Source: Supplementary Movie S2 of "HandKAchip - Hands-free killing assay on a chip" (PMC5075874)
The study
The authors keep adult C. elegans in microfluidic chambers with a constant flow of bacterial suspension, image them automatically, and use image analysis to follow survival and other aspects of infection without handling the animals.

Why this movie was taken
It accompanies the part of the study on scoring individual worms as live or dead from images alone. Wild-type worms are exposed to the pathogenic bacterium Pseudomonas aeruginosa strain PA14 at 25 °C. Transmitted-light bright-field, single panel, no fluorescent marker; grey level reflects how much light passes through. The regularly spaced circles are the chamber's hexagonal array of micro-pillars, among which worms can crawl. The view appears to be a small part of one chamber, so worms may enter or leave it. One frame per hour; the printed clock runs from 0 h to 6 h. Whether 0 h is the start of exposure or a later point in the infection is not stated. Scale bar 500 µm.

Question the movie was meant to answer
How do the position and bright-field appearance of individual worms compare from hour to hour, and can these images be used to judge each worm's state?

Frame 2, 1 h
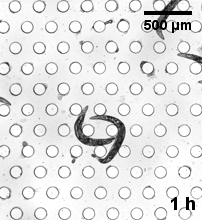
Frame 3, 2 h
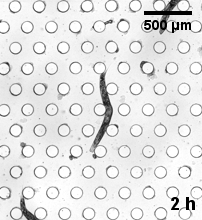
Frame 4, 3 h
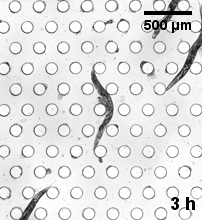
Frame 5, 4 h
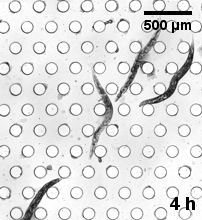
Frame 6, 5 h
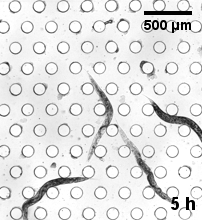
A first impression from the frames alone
The dying central worm appears to lengthen as it clears, as if body-wall muscle relaxes after a contracted phase. Seen: at 2-3 h the head-side tip ends about level with the neighbouring pillar. At 4-5 h it extends well past that pillar, by roughly 70-100 µm judged by eye, while the tail end stays in nearly the same place and the mid-body bend remains. Contour length therefore seems to rise by roughly a tenth. The notes called this a slight shift of one end, but simple drift should move both ends. Established: dying C. elegans can contract in a death rigor and later relax. Inference: the 2-3 h body may already have been contracted, with later lengthening reporting muscle relaxation and cuticle recoil after pressure loss. If so, length change would be a death marker that hourly frames can catch even when the contraction itself is missed. The blunt tip at 2 h also looks narrower and more pointed later, which fits stretching or loss of pressure. Alternatives are a tip too faint to see at 2-3 h, a change in tilt, or a different worm at 2 h.

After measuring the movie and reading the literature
One dying worm lengthened at its lower end
One worm dying of a bacterial infection became roughly a tenth longer within an hour as it began to turn transparent, at one end only, but three other worms followed through the same change did not clearly lengthen.

What could not be tested comes first. Whether muscle relaxes as this worm clears needs a muscle readout and minute-scale imaging, which these files lack. The test that could be run, repetition in Movie S1, went against the claim: across clearing, three traceable worms changed by +4, +1 and -1%, and pooled faint worms were not longer than dark ones.

In Movie S2, the one worm that can be followed does lengthen. With the stage still to 0.05 px and a worm-free background subtracted, its midline measures 916 and 940 µm at 2 and 3 h and 1031, 1036 and 1035 µm afterwards. The size of the 3 to 4 h gain depends on threshold: 7-13% at thresholds of 30 or less, but 3-8% at 45 or more. High thresholds lose fading tips, which biases them low, yet a small amount of sliding cannot be excluded. A faint whip beyond the upper tip is seen in all frames; it is too weak to measure better than a few pixels.

The gain is not where the first reader put it. The lower part gains 92-105 µm at thresholds from 15 to 60, while the upper part loses 13-61 µm and swings sideways. A tail-like whip above, a blunt lower end and a pharynx-like bulb near the lower tip suggest that the lower end is the head, so the reader probably had the worm reversed.

Re-extension after a contraction around death is the best explanation, at about 0.45. The final length matches dark worms at 0 h (1032 and 1093 µm), but others at 1 h were shorter (about 860-900 and 760 µm, the latter partly overlapped), so 940 µm need not be abnormal. S1 worm A gained about a quarter while still dark. Ordinary fluctuation is thus a serious rival, at about 0.3. Material emerging at mid-body at 3 h allows a part for pressure loss, but the body did not narrow as it lengthened (86 µm at both 2 and 4 h).

The nearest work is Galimov et al., who describe contraction at death, head shortening and recovery of length. The Lifespan Machine study already uses sudden size increase as a death marker. The source paper, in the text passages, Figures 1, 2 and 5 and supplement text I looked at, scores opacity and does not report length. What remains is one infected worm on a chip, without a repeat: a possible new case of a known event, of low interest.

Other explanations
1. Ordinary length or posture fluctuation, contracted then limp, about 0.3. For: posture changed between 2 and 3 h; S1 worm A went 66, 76, 82 px while still dark; dark S1 worms had interquartile range 76-92 px, pooled across animals and so partly size. Against: new length holds for three frames.
2. Pressure loss or osmotic change after material came out at mid-body, about 0.15. For: extrusion at 3 h. Against: width did not fall when length rose (86 µm at 2 h and 86 at 4 h; 105 at 3 h includes the protrusion), and narrowing to 75 µm came only by 6 h. That timing also speaks against simple stretching at constant volume.
3. Measurement: faint tip, nose hidden by pillar, or sliding, about 0.1 as the main cause. For: threshold dependence; nose touches a pillar at 3 h with a faint trace up to about 4 px beyond; upper loss partly offsets lower gain at high thresholds. Against: total still rises at every threshold, and at 2 h, with the blunt nose clear of the pillar ring, threshold-20 length is 916 µm.
4. Stage drift: excluded. Tilt: unlikely, as chamber height prevents worms crossing; inference.
5. Different worm at 2 h: possible, but the gain is already in 3 h to 4 h, where bend and debris persist.

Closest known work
Nearest: PMC5863043 (opened), Galimov et al. 2018: transient shortening at death by muscle hyper-contraction, head shortening pushing the pharynx back, then recovery of initial length, possibly by Ca-dependent osmotic swelling. Same: shorter, then longer body around death, at one end. Differs: death by peroxide, heat or old age, with muscle readouts.
PMC9524676 (opened), Lifespan Machine 2022: gradual decrease then sudden increase in apparent body size, used as a death marker across nematode species. So the marker idea is already published. Differs: apparent size, not midline length, and not PA14 on a chip.
What is left as new: only the setting, one PA14-infected worm on a chip. PMC3720247 and PMC6718543: abstracts only; neither abstract mentions length. Stroustrup 2013 could not be opened.

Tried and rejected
Stage drift. Faint whip as sole cause. Pooled S1 length against opacity: faint worms were not longer (medians about 53-80 px against 86 px dark); this goes against the claim, though fragments and size differences make it weak. S1 traces of A43 (wrong worm), A48 (larva joined), C and D (cut by box or merged) and E44 (merged) were rejected on inspection. A retrace of C and D failed with a syntax error and gave nothing.

